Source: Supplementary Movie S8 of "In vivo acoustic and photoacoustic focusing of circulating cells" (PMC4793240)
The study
The authors apply acoustic forces, made by ultrasound or by laser pulses (photoacoustic), to cells moving in blood and lymph vessels of living, anaesthetised mice, and test how these forces affect the flowing cells.

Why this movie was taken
It is one of the ultrasound tests on blood vessels in the thin ear skin of a live mouse (nude mice were used for most of the work). An ultrasound source of about 3 MHz acts on the ear while the vessels are filmed through a transmitted-light microscope. Single panel, colour image, no fluorescent marker described; blood is seen by its own red colour. Printed text gives the ultrasound state (off or on), and a blue-green arrow is drawn in some frames; its meaning is not explained in the legend. The paper gives an average blood velocity of about 5 mm/s for these experiments and vessels of roughly 60 µm. No clock or scale bar is seen; frame interval, playback speed and exact intensity for this movie are not stated.

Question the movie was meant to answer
Does the blood in these vessels look or move differently when ultrasound is on compared with off, and if so, where?

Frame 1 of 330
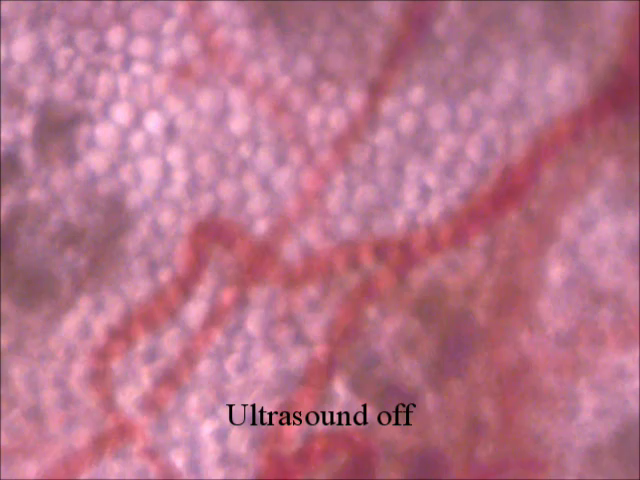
Small blood vessels run through the thin skin of a living mouse ear, meeting or crossing at a central junction that leads into a wider trunk. Haemoglobin absorbs the transmitted light, so the vessels stand out by their red cells; plasma and vessel walls are barely visible. The two thinnest vessels at the junction lie in one straight line, so they may be a single vessel passing through it. The surrounding sheet of round, close-packed cells is probably ear cartilage, whose lipid-filled chondrocytes form such a honeycomb in mice, and the blurred dark patches may be hair follicles or glands.

Normally, red cells carry oxygen through these branches, deforming and mixing as heart-driven pressure moves them at millimetres per second. The experiment asks whether ultrasound can overcome that drag. Red cells are denser and stiffer than plasma, so in a standing wave they are generally driven toward pressure nodes, where they can crowd together. At 3 MHz, nodes lie about 250 µm apart, wider than a vessel, so any effect could be local.

Ultrasound is off, so this is the baseline. Blood fills the main branches almost continuously, with no obvious clump or cell-free gap. The beaded look near the junction could reflect uneven red-cell packing, but overlying cartilage cells bending the light could also produce it. One still frame cannot show flow speed or direction, or tell arterioles from venules.

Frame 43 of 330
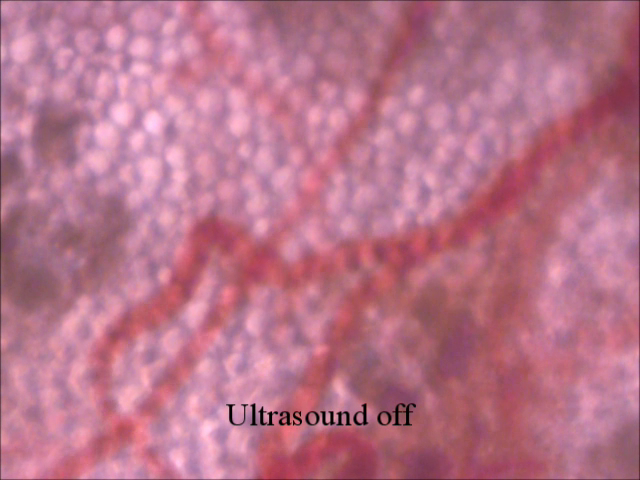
Blood is moving through the resting network: a plasma-rich gap enters the thin, straight limb of the loop at its far end in the first frames, reaches the junction by about frame 15 and fades into the upper branch beyond. Flow in this limb therefore runs toward the junction, and the upper branch continues the same route. The limb pales as the gap passes and then regains its red cells, as expected from uneven trains of red cells and plasma.

The loop's wider limb also carries blood toward the junction, but its density pattern creeps only about one vessel width in twenty frames, several times slower than the gap. Both speeds lie far below the reported 5 mm/s unless playback is slowed. Individual red cells are not resolved, and the trunk, being evenly filled, gives no readable movement.

The beads beside the junction stay in place while blood moves, so they are probably overlying chondrocytes bending the light and not packets of red cells. No vessel visibly constricts, and no clump or lasting gap forms.

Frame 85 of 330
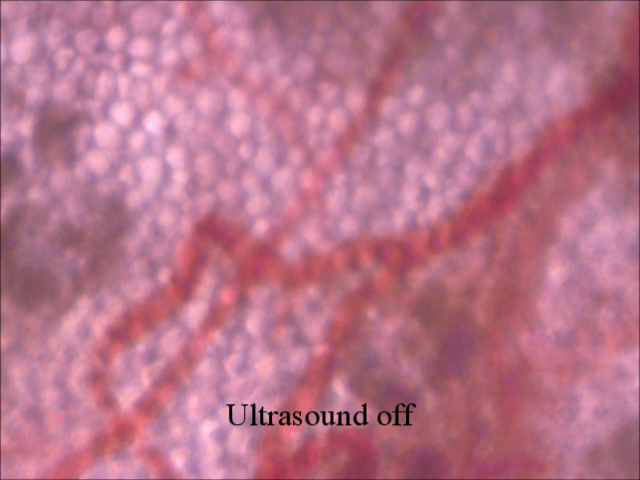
Resting flow keeps delivering uneven blood to the straight limb of the loop: another plasma-rich gap enters at its far end soon after frame 41, crosses to the junction in roughly fifteen frames, and a weaker pale stretch follows before the limb is densely filled again by frame 85. Because the paling travels along the vessel, it is a passing fall in red-cell content and not a focus change or a local constriction.

The wider limb stays red while its own faint density pattern creeps slowly toward the junction. In branching channels the faster-flowing branch usually draws the larger share of red cells (PMC6941945); the straight limb is the faster of the two yet the more often pale, so the gaps may already be present in the blood that reaches it. Faint pale packets in the lower branch seem to move toward its fork with the trunk, so the trunk is probably a draining venule.

The trunk and main branches keep their blood, with no lasting gap, clump or change of width. Since the straight limb recovers by itself, a brief paling there later would not show an acoustic effect.

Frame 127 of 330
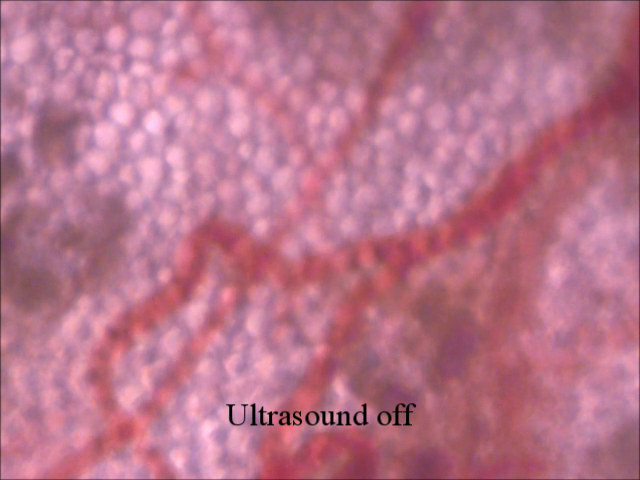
With ultrasound still off, the two limbs of the loop carry separate trains of dense and dilute blood toward the junction, so their fullness changes out of step. The straight limb is paler than at the previous note because red-cell content falls gradually and new plasma-rich stretches travel along it from about frame 113. The far bend of the wider limb is fuller, because a dilute stretch that lay there has crept on toward the junction, much more slowly.

These opposite changes need no shift of red cells from one limb to the other, nor any active change in vessel resistance: moving packets with different timing account for them. Both limbs keep their direction of flow, so the resting circulation is steady in direction although uneven in haematocrit. Because plasma and walls are barely visible, a slimmer column in the straight limb may simply mean fewer red cells near the wall. The trunk, connection and upper branch remain filled.

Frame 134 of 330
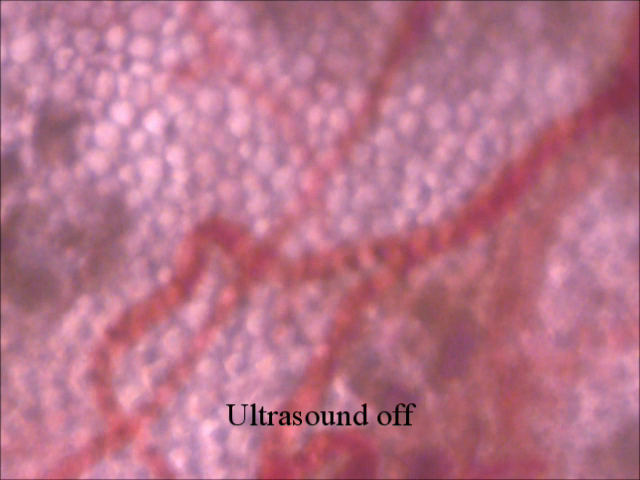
With the label still reading ultrasound off, the straight limb of the loop keeps paling, now steadily and without a refill between, as a dilute stretch of blood moves along it toward the junction. It ends about a fifth below its average resting density, at the lower edge of its earlier variation, and the upper branch pales slightly too. At this limb's visible pace a packet needs some tens of frames to cross it, so successive frames show the same blood moved a little further. A constricting wall is not needed to explain it.

A second change is new. In the last two frames the connection between the junction and the trunk, which had stayed evenly filled until now, loses roughly a sixth of its red-cell density near the junction. This is slightly below anything it showed earlier at rest. It could be a dilute packet arriving, or the first sign of the acoustic effect if the printed label lags the real switch. The trunk and wider limb remain filled, with no clump.

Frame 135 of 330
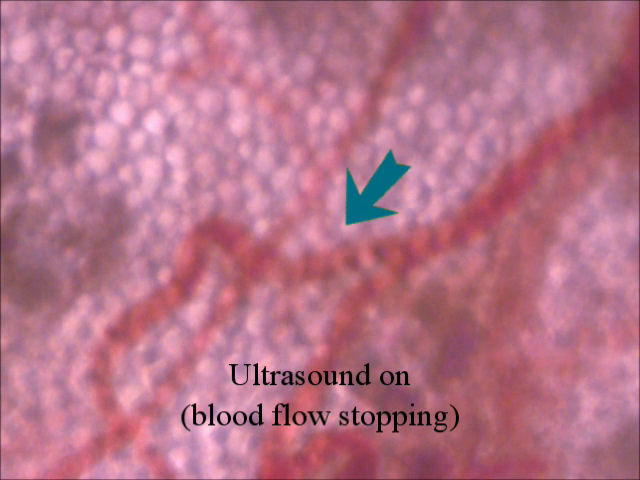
The printed label now reads ultrasound on, but the image beneath it is the same one as in the previous frame, so it cannot show whether blood has responded. The trunk, junction and both limbs hold exactly the same red cells only because no new moment has been recorded. The label also says "blood flow stopping", which is the authors' reading.

The arrow points to the beaded stretch connecting the junction to the trunk, probably where they saw the effect. Its beads were there throughout the baseline and are not red cells newly gathered by the acoustic field. Its blood column had already begun to thin just before the label changed, so the label may not mark the switch to the exact frame.

Radiation force on red cells begins almost at once, whereas gathering them against flow takes longer and constriction by wall muscle usually takes seconds. If flow really stops, the packets moving toward the junction in both limbs should slow and halt, or red cells should pack into a lasting clump with a paler stretch nearby.

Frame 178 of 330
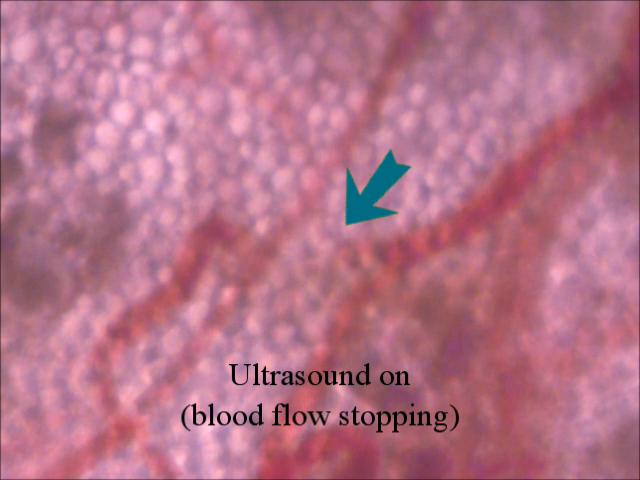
With ultrasound on, the connecting vessel between the loop junction and the trunk loses its red cells, and blood upstream stops advancing. Next to the junction its column falls to half density within about six frames and nearly vanishes in about twenty, slimming by a quarter to a third as it pales; the end near the trunk fades more slowly. The gap persists, while the trunk, its lower branch and most of the wider limb keep blood.

Flow failure upstream is visible. A plasma-rich gap moving down the straight limb slows, halts just short of the junction near frame 155, then drifts back. The wider limb's density pattern, which had crept toward the junction, also reverses slowly. Losing this outlet would stall both limbs.

The slimming fits a narrowing lumen, squeezed by radiation force or by wall muscle, but red cells driven out and replaced by plasma would look similar; the quick onset fits muscle less well unless playback is fast. No distinct clump marks where the cells went. Round cells now show across the emptied stretch, supporting overlying cartilage as the source of the beads. The wider limb's bend transmits slightly less red light, perhaps from packed or deoxygenating blood.

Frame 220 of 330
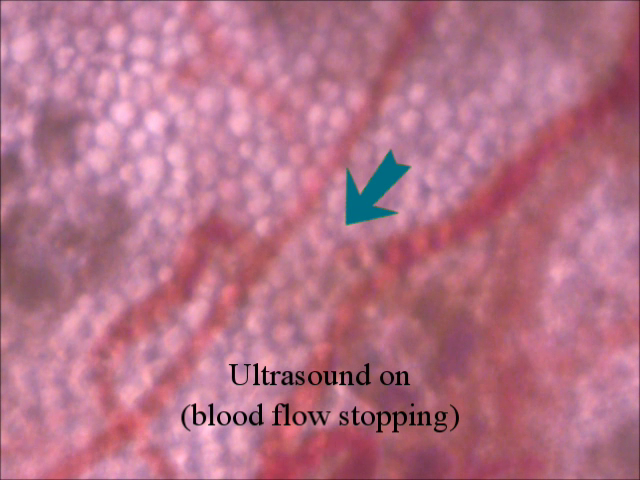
With ultrasound still on, forward flow returns to the route beside the blockage: the plasma-rich blood stalled in the straight limb is pushed through the junction into the upper branch, and red-cell-rich blood follows. From about frame 178 the pale stretch sweeps along both vessels, and dense blood refills the straight limb first and the upper branch about ten frames later, reaching its far part by about frame 196. The two now form one continuous column at resting density past the empty connection.

The travelling front shows flow from the loop into the upper branch, the same direction as before ultrasound and faster than most resting packets. Losing the connection may have diverted more blood this way, but the straight limb and upper branch were already one route, and may be a single vessel crossing the others, so a passing rise in upstream pressure would also do.

The network is therefore not in complete stasis. The wider limb behaves differently: its pattern stops drifting backward near frame 193 and then creeps forward well below its resting pace, so its dark blood is nearly stagnant. The connection's persistent gap still fits local compression, red-cell exclusion or constriction.

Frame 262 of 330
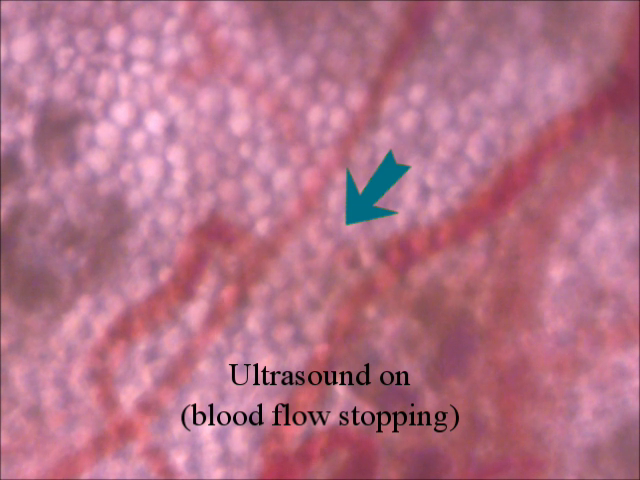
With ultrasound still on, flow in the straight limb of the loop falters and then reverses. Paler blood enters from the far end and advances until about frame 248, when its dense and dilute bands come to rest short of the junction and begin to drift slowly back the way they came. The limb loses about a fifth of its red-cell density with this paler blood, while the upper branch stays filled and joined to it by a continuous column.

This back-and-forth movement differs from the resting state, in which every readable packet travelled toward the junction. Pressure at the two ends of this route is probably now nearly balanced, so small changes elsewhere can tip the flow either way. A focus change cannot move a band along a vessel.

The wider limb keeps its dark blood and barely moves, and the trunk stays filled. The arrowed connection remains without visible red cells, and its remnant near the trunk has faded a little further. Whatever excludes red cells is held in place locally, but this still cannot separate acoustic compression or exclusion from wall-muscle constriction. Refilling after switch-off, and its speed, would help.

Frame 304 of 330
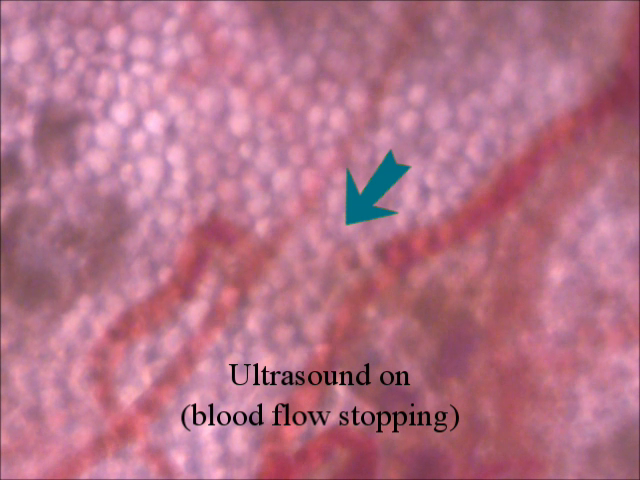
Flow through the straight limb and upper branch runs backward while ultrasound stays on, and it now brings in blood almost without red cells. The limb's bands keep drifting away from the junction until about frame 276, and the limb regains its density as fuller blood follows. From about frame 296 the upper branch empties from its far part first, and the pale front sweeps toward the junction, leaving by frame 304 only a short red remnant beside it.

A front that travels along the vessel means that cell-poor plasma is probably displacing the red column, in the opposite direction to the earlier refill. A narrowing spreading along the wall could also advance like this. Why this blood lacks red cells is not shown; they may be held back or diverted before they reach the branch.

The trunk and both loop limbs stay filled and nearby cartilage cells keep their sharpness, which argues against a focus change. The arrowed connection is still without visible red cells, and the wider limb remains nearly motionless. The forward route past the blockage has therefore failed by reversal, not by simple arrest, which would leave a standing red column.

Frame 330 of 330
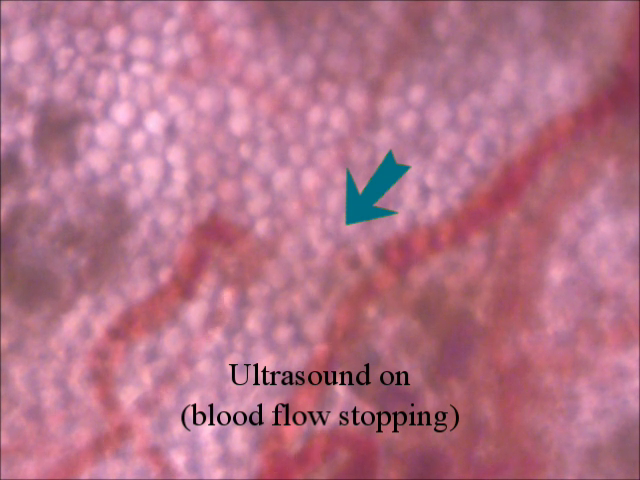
The pale front coming down the upper branch passes the junction and sweeps the straight limb from its junction end to its far end, so this limb loses most of its visible red cells while ultrasound stays on. The far end clears by about frame 313, and the limb stays at roughly a third of its resting density to the end, far below any baseline paling. A faint remnant near the junction fades further.

The front continues the backward movement seen in the upper branch. The limb's column pales with little change in width, so replacement of red-cell blood by cell-poor plasma explains it better than a closing lumen, although wall and plasma cannot be seen directly. Simple arrest would have left a standing red column.

The trunk and wider limb stay filled, and the wider limb's pattern only creeps toward the junction below its resting pace, so its blood is nearly stagnant. The arrowed connection remains without visible red cells.

The response is therefore local and uneven: one segment lost, one limb nearly stopped, and one route with reversed flow. The movie ends with ultrasound on, so it cannot show whether flow recovers, nor prove acoustic cause from one trial.

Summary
Red cells carry oxygen through connected ear vessels, where a change in one segment can alter flow in its neighbours. Their haemoglobin makes the blood visible, whereas plasma and walls barely show. Times are frame numbers because no clock is given.

With ultrasound off (1–134), plasma-rich gaps travelled along the loop's straight limb to the junction and into the upper branch, while the wider limb's blood crept toward the junction several times more slowly. The switch-on frame (135) repeats the previous image. The arrowed connection then slimmed and lost its red cells, largely by 160; blood in both limbs stalled and drifted back. Between 178 and 196 forward flow refilled the straight limb and then the upper branch. From about 248 flow there reversed, and from 296 to 313 a cell-poor front ran backward through the upper branch and then the straight limb. The trunk, lower branch and wider limb kept blood.

Acoustic compression, red-cell exclusion and wall-muscle constriction remain possible for the connection; cell-poor plasma best explains the later emptying.

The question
Largely answered for this trial. Blood looks different with ultrasound on: the arrowed connection is filled at 1, 85 and 127, but lacks visible red cells at 178, 220, 262 and 330. Loss later includes the upper branch (304) and straight limb (330), while the trunk, lower branch and wider limb stay filled, so the change is local.

Blood also moves differently. Individual red cells are unresolved, but moving dense and pale stretches show flow toward the junction in both limbs at rest. With ultrasound on, the wider limb drifts backward (143–192) and then barely creeps, and the straight limb halts, surges forward and reverses. The trunk's flow cannot be read, so arrest throughout the network is not shown. The connection's column had begun to thin one or two frames before the label changed, so onset is not exact. The authors call the stopping reversible, but the movie ends without switch-off, and one trial without a sham control cannot prove ultrasound was the cause.

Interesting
First, red-cell loss ends sharply near the fork where the trunk meets the lower branch (178–330). This could mark a constricting branch entrance or the edge of an acoustic field. The boundary is clear, its cause uncertain. Labelling plasma and vessel wall, mapping pressure and moving the ultrasound source could separate these.

Second, the straight limb and upper branch refill in the forward direction (178–196) and empty in the reverse one (296–313). Losing the connection may leave pressures along this route nearly balanced, so flow tips either way. I am confident of both directions, but only moderately that the lost connection causes the reversal, because these two vessels may be one that simply crosses the others. Imaging in depth, high-speed tracking of labelled red cells and repeated on–off trials with sham controls could test it.

Third, the wider limb keeps dark blood that barely moves while its outlet is empty (178–330). Packed or nearly stagnant red cells may be losing oxygen. Retention and slowing are clear; deoxygenation is tentative, since the bend transmits only slightly less red light. Spectral oxygen imaging could test it, and filming after switch-off would test recovery.

